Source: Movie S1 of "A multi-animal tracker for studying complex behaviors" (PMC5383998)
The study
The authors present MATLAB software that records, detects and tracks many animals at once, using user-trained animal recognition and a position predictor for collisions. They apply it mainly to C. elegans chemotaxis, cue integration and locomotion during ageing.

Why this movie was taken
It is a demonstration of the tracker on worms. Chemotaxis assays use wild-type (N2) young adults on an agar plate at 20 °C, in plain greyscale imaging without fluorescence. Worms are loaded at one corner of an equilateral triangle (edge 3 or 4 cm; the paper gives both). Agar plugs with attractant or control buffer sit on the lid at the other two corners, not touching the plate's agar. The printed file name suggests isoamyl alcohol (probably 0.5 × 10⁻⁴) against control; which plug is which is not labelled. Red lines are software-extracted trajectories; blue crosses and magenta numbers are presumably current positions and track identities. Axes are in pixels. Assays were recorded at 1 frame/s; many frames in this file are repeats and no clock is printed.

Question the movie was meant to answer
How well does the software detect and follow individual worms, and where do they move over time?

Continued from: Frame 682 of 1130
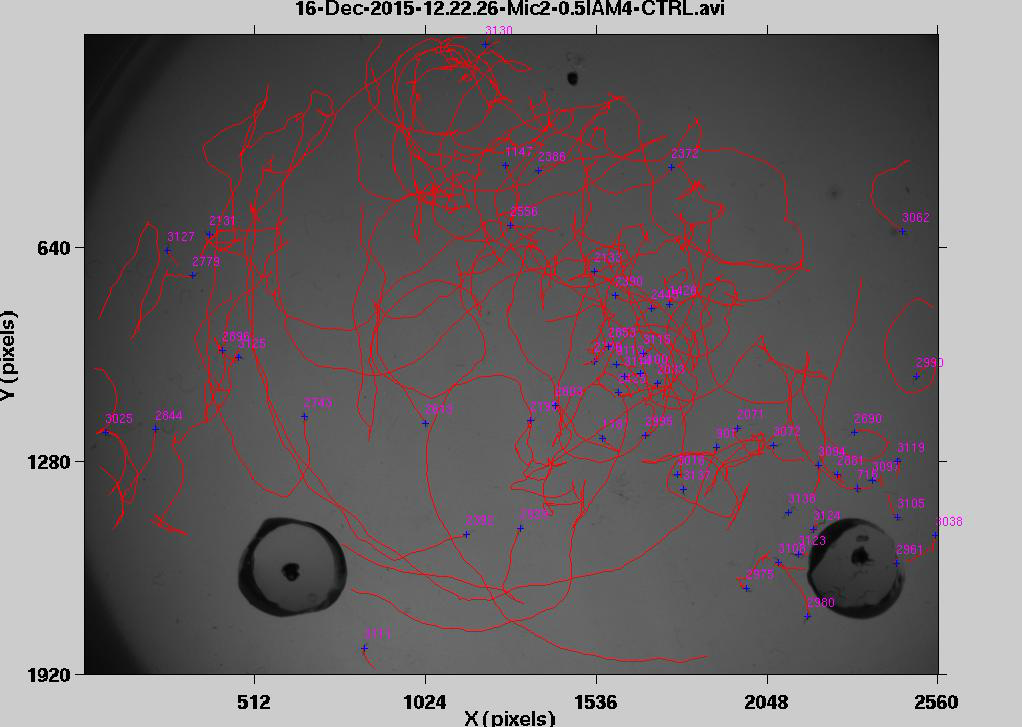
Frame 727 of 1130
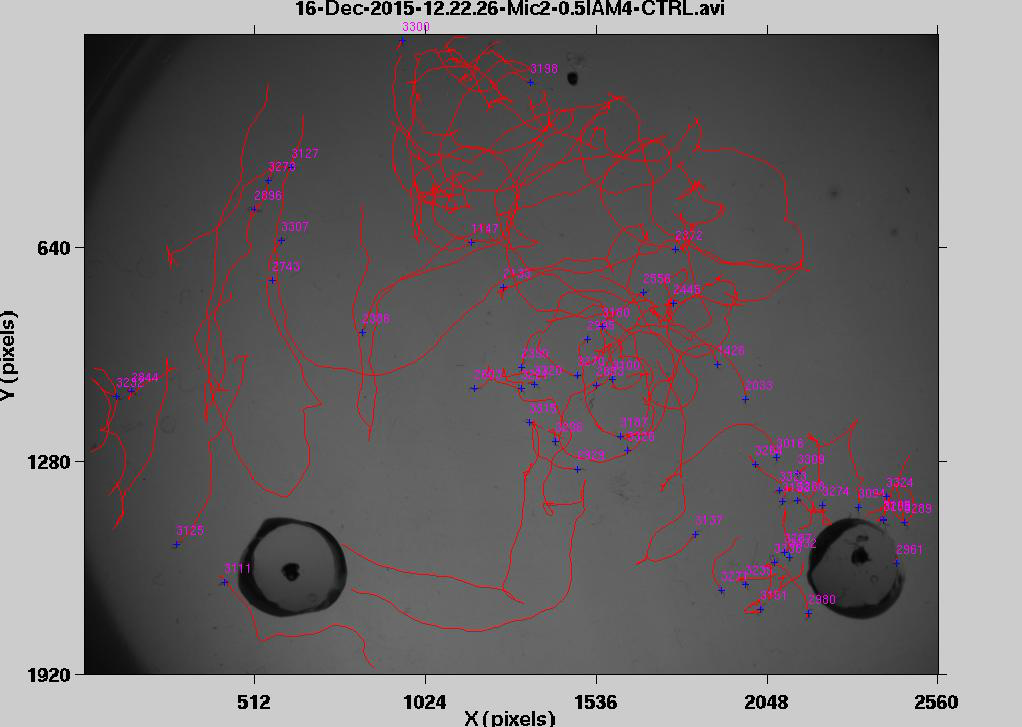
The worms are gathering more firmly at the favoured plug, mainly because strays turn back. About twenty tags now lie close to it, some possibly false rim detections or renumbered animals. Worms 716 and 3094 climbed away from the plug and then came back down, and 2690 also returned before its tag was lost. Such excursions and returns fit falling odour reactivating AWC and prompting reorientation.

Recruitment continues too. Worm 3016 ran from mid-plate in an arc into the cluster, and 2071 joined its inner side, so I was wrong that 2071 was drifting away. Worm 3137 crawled down, slowed, turned sharply and headed for the plug, while 2033 and 1426 left the mid-plate knot in its direction. Worm 901 did go on inward.

On the opposite flank, several worms, including 2743 and 3127, climbed toward the loading side. Two went the other way: 3111 rounded the other plug to its outer rim, and 3125 descended beside it. Whether either stays is unknown.

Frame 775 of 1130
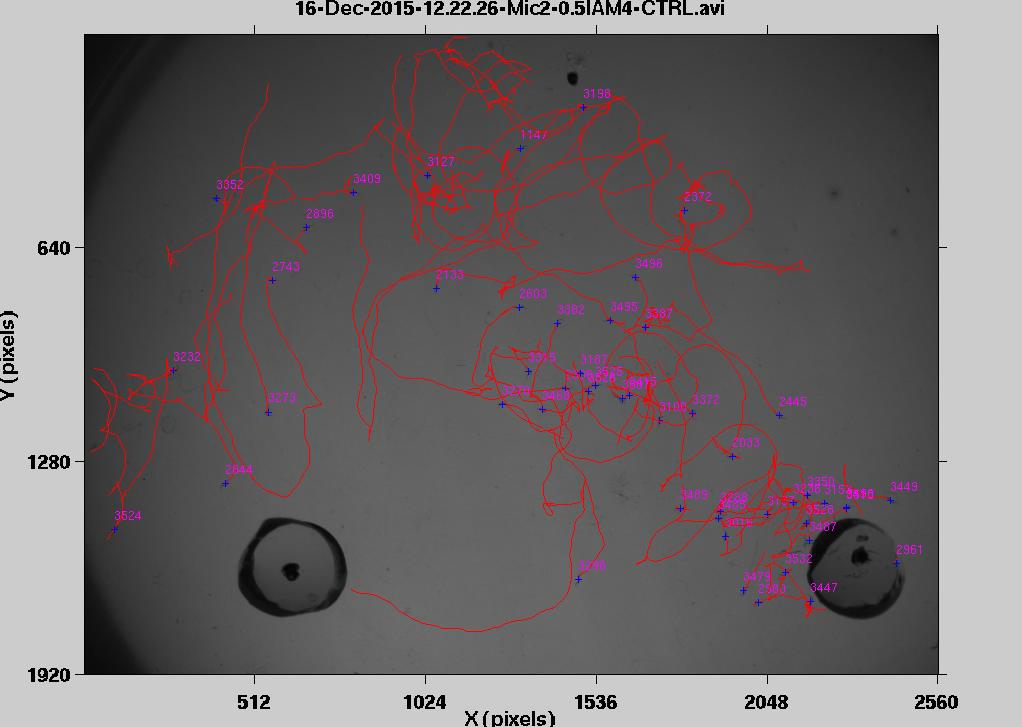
The worms are keeping up a high density around the favoured plug, with about fifteen to twenty tags but continuing turnover. Worm 3137 overshot above the cluster, then turned back into it, a recovery that fits falling odour releasing AWC and triggering reorientation. From mid-plate, 2033 came down but slowed short of the cluster, 1426 reached its inner edge before its tag was lost, and 2445 is making a smooth run down the outer side. Losses offset this: 3289 rounded the plug's outer side and was lost below it.

Two or three worms are visible beneath the plug, mostly untagged, so the tags understate how many animals are at the source.

At the other plug, 3111 lost its tag at the outer rim, and a worm, almost certainly the same one, crossed beneath and came straight out below, where it crawled on without stopping. Worm 3125 turned off toward the plate's side, where its body stayed visible after its tag was lost, so neither was held there. On that flank, 3273 reversed its climb and 2844 descended, while 3127 continued to the loading side. Worm 2386 ran into the mid-plate knot, where local turning persists. Tag 2743 stayed in place after its worm climbed on, probably as 3307.

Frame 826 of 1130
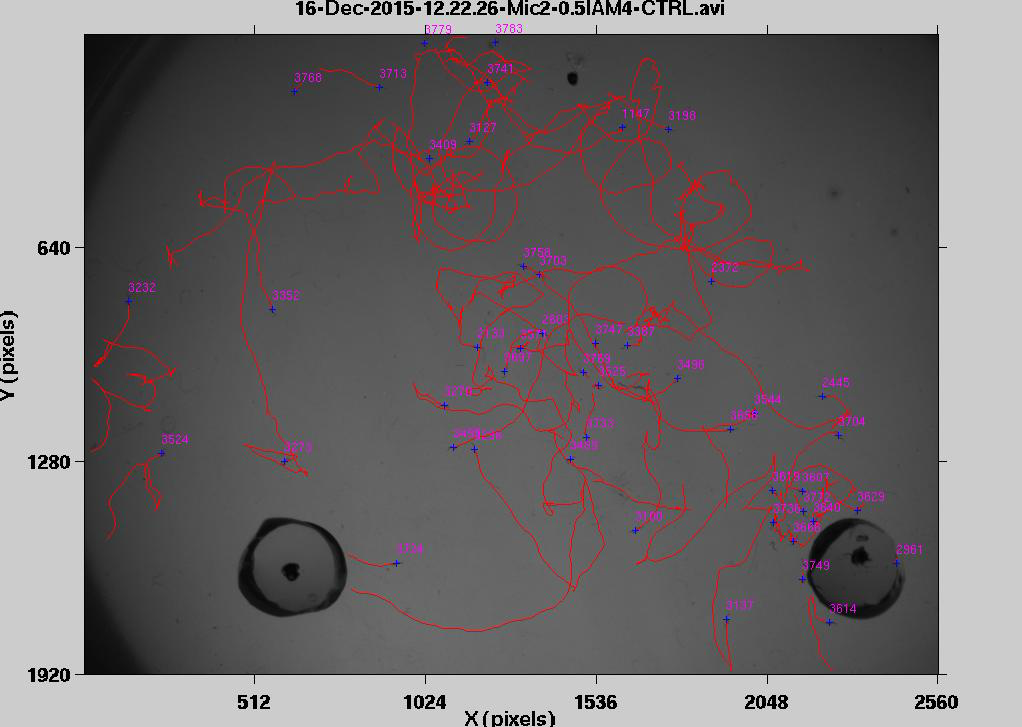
The tagged cluster at the favoured plug is thinning from close to twenty to roughly ten, so worms no longer arrive faster than they are lost. Some loss is real: 3489 and 2033 drew back to mid-plate, and 3704 is leaving upward. The tracker misses others: dark, tangled bodies lie untagged against the inner rim, and a few more are visible beneath the plug. Longer exposure could also adapt AWC and weaken odour-driven turning, but the movie cannot test this.

Correction still happens: 3137 ran to the lower edge of view, then turned back up. Worm 2445 did not complete its run down the outer side; it stalled and reversed, correcting my earlier reading. Worm 3658 is crossing from mid-plate toward the cluster.

At the other plug, 2844 reached the rim and was lost; 3724, perhaps the same worm, then emerged and crawled inward. Worm 3273 shuttles just above it while 3352 descends a used track, so visits continue without a gathering. The stationary tag 2743 vanished in place, as expected if no worm was under it any longer.

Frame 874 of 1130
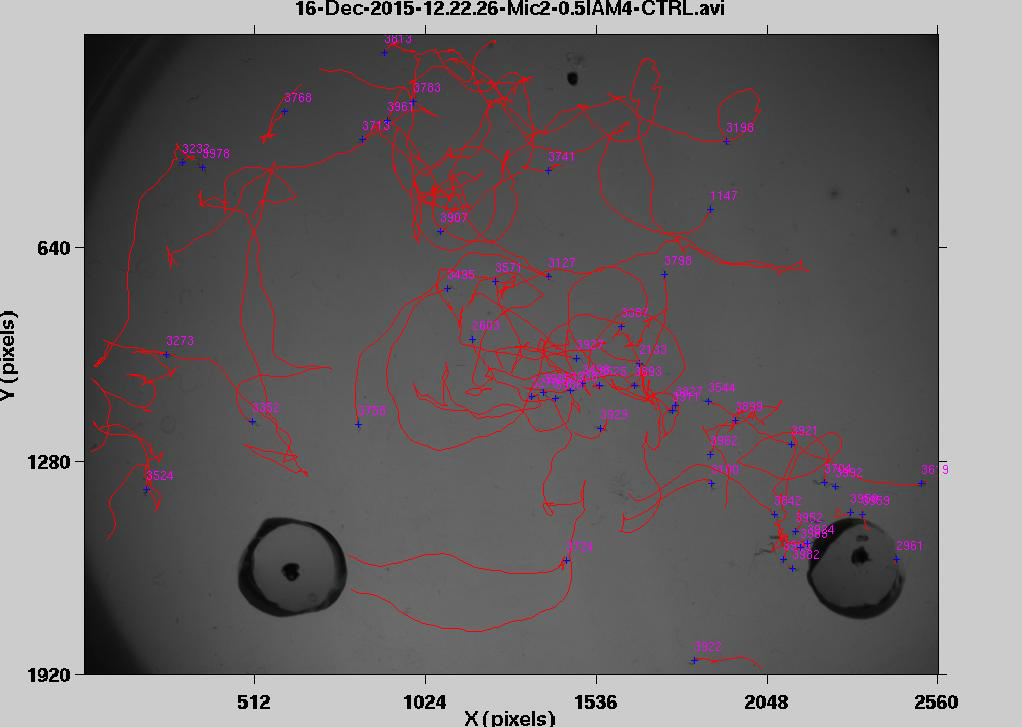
The worms are holding, not abandoning, the favoured plug: roughly a dozen tags remain around it, so the thinning has levelled off. Worms 3842 and 3100 met between mid-plate and the plug, then moved on together; 3842 reached the inner cluster while 3100 stalled behind. Worm 3736 wandered inward and came back, and 3704 looped back too, so I was wrong that it was leaving. These returns fit falling odour releasing AWC and prompting reorientation.

Correction is not reliable, though. Worm 3137 climbed past the cluster to a loose group above it, where 2372 and 2445 met before their tags were lost. Worm 3619 ran outward, and 3922 crawled off along the lower edge.

Mid-plate worms, joined by 3489, bunched into a tight row of tags, so contact or old tracks probably hold them alongside weak odour cues. At the other plug, 3273 left, 3724 stopped between the plugs, and no worm settled.

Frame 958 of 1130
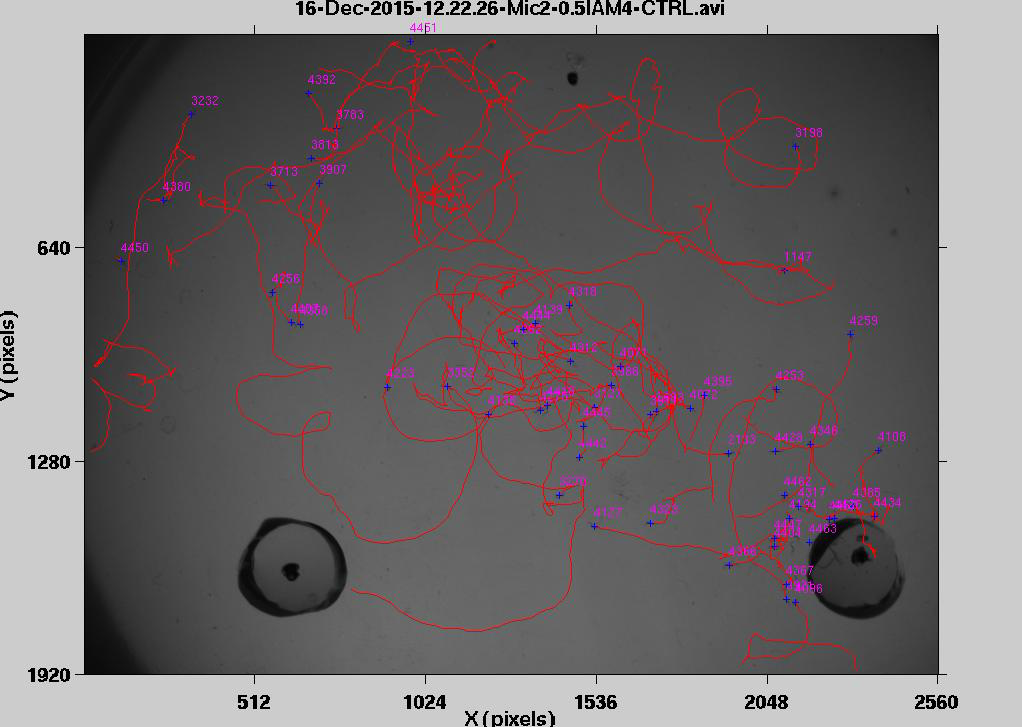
The worms keep a steady crowd at the favoured plug, about fourteen tags close in, while exchanging members. Worms 3544, 3982 and 3899 ran down from above, and 2133 finally left the mid-plate knot in that direction. Worm 3921 made a wide loop up the plate and came back, and 4096 shuttled along the lower edge before climbing to the inner rim; both returns fit reorientation as odour falls. Worm 3922 was not escaping along the lower edge, as I suggested: it turned and climbed past the cluster.

Departures persist: 4127 made a nearly straight run inward, and 4259 and 4253 climbed away. AWC adaptation or weak far-field steering could explain these equally well. A few worms are visible beneath the plug, mostly untagged and changing place from frame to frame, so part of the crowd is active directly under the source.

The other plug is deserted. Worm 3352 descended toward it, then curved past and up into the mid-plate knot. Loading-side worms such as 3907 and 3713 are shifting onto the far flank, probably still searching.

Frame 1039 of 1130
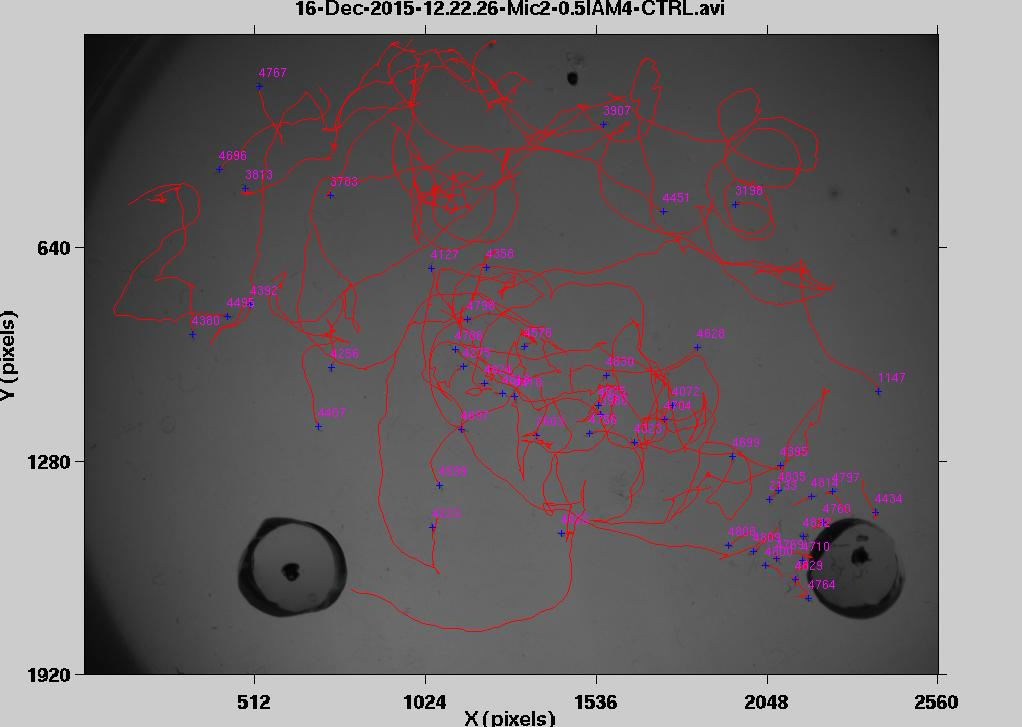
The crowd at the favoured plug is still in dynamic balance, with about fourteen tags nearby although individual worms come and go. Worm 2133 entered from mid-plate, overshot up the outer flank, then turned back into the cluster, as expected if falling odour reactivates AWC and prompts reorientation. Worm 4395 wandered in from mid-plate, and 1147, after long shuttling in one place, began a sustained run down the outer side; a turn onto a rising gradient could explain this, though chance could too.

Retention fails for others: 3921 crawled past the lower rim and out of view, while 4127's inward run bent back toward the loading side. Worm 4259 reversed its climb but then drifted to mid-plate. About four or five worms, nearly all untagged, are visible beneath the plug, so lost tags there need not mean departures.

At the other plug, 4223 came down on its inner side, turned sharply and retreated. Worm 3907 was not moving onto the far flank, as I suggested; it crossed the loading side instead. Worms 4392 and 4407 did descend that flank.

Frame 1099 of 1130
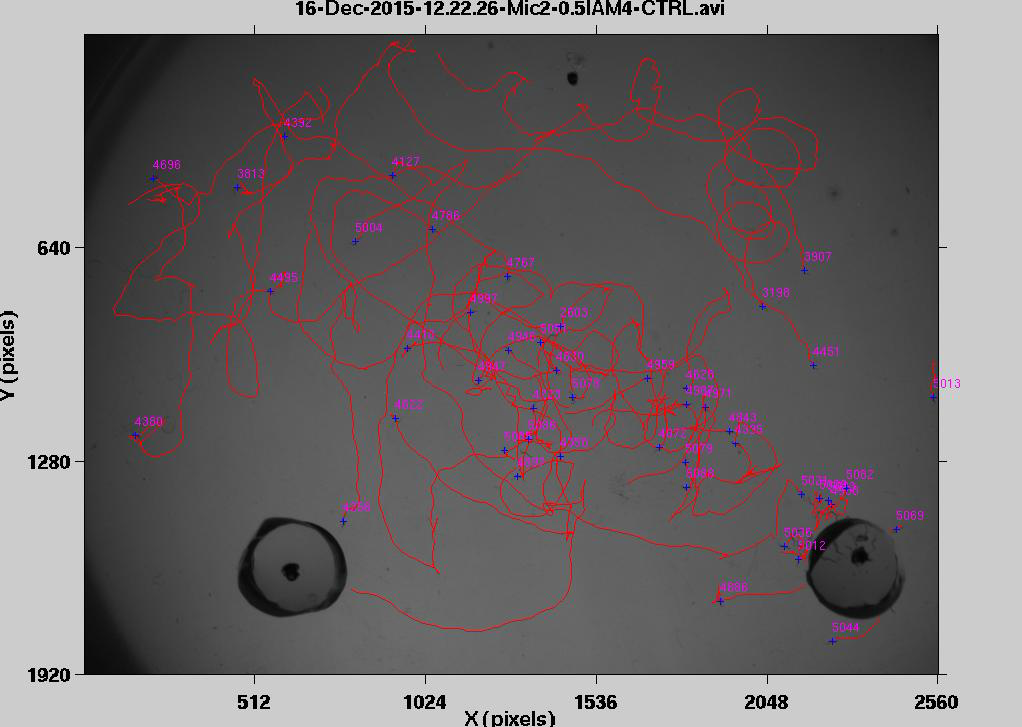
The tagged crowd at the favoured plug swells to roughly twenty, then falls back to about ten, but part of this fall is worms going where the tracker cannot follow: about five untagged bodies are now visible beneath the plug. Some worms did move off: 4886 crawled straight inward off the lower rim, and 4395 and 4843 drifted back to the mid-plate search group, which is now the larger tagged gathering. Nearly every tag at the rim is newly numbered and 2133's vanished beside the plug, so individual stays cannot be followed. Weak gradients or AWC adaptation could both let worms leave.

Recruitment may resume: 4451, 3198 and 3907 have each left looping or wandering near the loading side for long runs down toward this plug. Worm 3198 in particular switched from tight loops to a run, consistent with suppressed turning on a rising gradient. Worm 1147's run instead veered to the edge of view, where it was lost.

Worm 4256 descended to just short of the other plug's rim. Worms 4127 and 4392 climbed back toward the loading side, so 4392's descent of the flank, noted earlier, did not last.

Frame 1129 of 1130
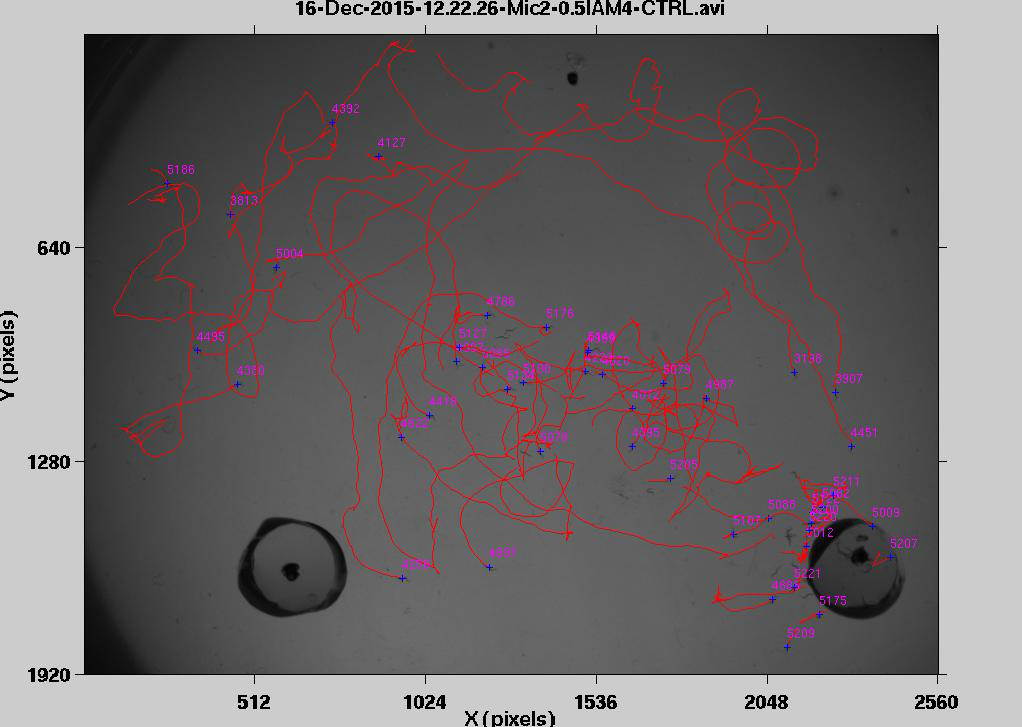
The worms end the movie still biased toward the favoured plug, with about a dozen tags around it, several untagged worms beneath it, and none on or under the other plug, yet exchange never stops. Worm 4886 paused after its inward run, turned and headed back, and 4843 re-entered the cluster, so these departures were brief; such recoveries fit falling odour reactivating AWC. Worm 5088 came down from mid-plate while 5107 passed it going out, and 5044 ran off beyond the lower edge, so turnover continues.

Recruitment did persist: 4451, 3198 and 3907 kept descending the outer flank, and 4451 is now close above the cluster. Worm 4256 curved past the other plug without stopping.

Roughly as many worms still search mid-plate, so odour probably acts as a noisy bias on turning rather than a trap. Tags above 5200 for several dozen worms show that crowding and passage beneath the plug break identities, so individual residence times remain unknown.

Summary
Young adult worms crawl away from the loading corner and probably use airborne isoamyl alcohol to bias their turning. From other work, isoamyl alcohol quiets AWC neurons and its removal activates them (PMC8600271), so falling odour should promote reversals and rising odour favour runs. No neural activity is visible here.

Times are frame numbers, because frames repeat and no clock is shown. At frame 1 nearly all worms are clumped. They fan out by 142 and come close to both plugs by 244 without a preference. By 307 one worm has been moving about beneath one plug, and about ten tags surround that plug by 478. Tags near it rise to nearly twenty around 658–806, fall to about ten by 826, then fluctuate until about a dozen remain at 1129. From 478 on, one to about six untagged worms are usually visible beneath this plug as well. Beneath the other plug only two single worms are clearly seen, near 515–541 and 741–757, and each goes through without stopping. Strays often turn back to the favoured plug, yet others leave, and a persistent mid-plate group keeps searching. The crowd is therefore a leaky balance of arrivals and departures.

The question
The movie answers this partly. Where the population goes is fairly clear: frames 142 and 244 show dispersal, and 478, 658, 874 and 1129 show gathering at one plug and beneath it. That plug is probably the attractant, but it is unlabelled and this is one plate.

The software finds most isolated worms and follows some for long stretches: 1147 keeps its tag from about 179 to 1057, and 3198 from about 711 to the end. It does less well where worms crowd, meet or pass under a plug, where most bodies go untagged although they can be seen. Numbers exceed 5200 for several dozen worms, tags 67 and 694 on a plug rim were probably false, and tag 2743 stayed behind after its worm moved on. Detection accuracy and residence times cannot be measured without manual counts.

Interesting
1. A mid-plate group persists and bunches into a row at 874. Worms may be held by contact, surface features or secreted cues where the gradient is weak. Confidence: moderate for the group, low for the cause. Test: control-only plates, rotated plates, and ascaroside-deficient *daf-22* worms.

2. Worms sometimes reuse paths: three descend one arc at 142, and 2392 and a companion share one at 658. They could follow grooves or chemical traces, or respond alike to the gradient. Confidence: low to moderate. Test: compare path overlap with shuffled tracks, and let single worms cross fresh or pre-crawled agar.

3. Worm 3198 makes tight loops near the loading side, then switches to a long descent by 1099. This could mark a change from local search to gradient-guided running, or a curvature bias that happened to relax. Confidence: high for the switch, low for the cause. Test: image AWC and AIY calcium in freely crawling worms, and score switches without odour and in AWC-ablated worms.

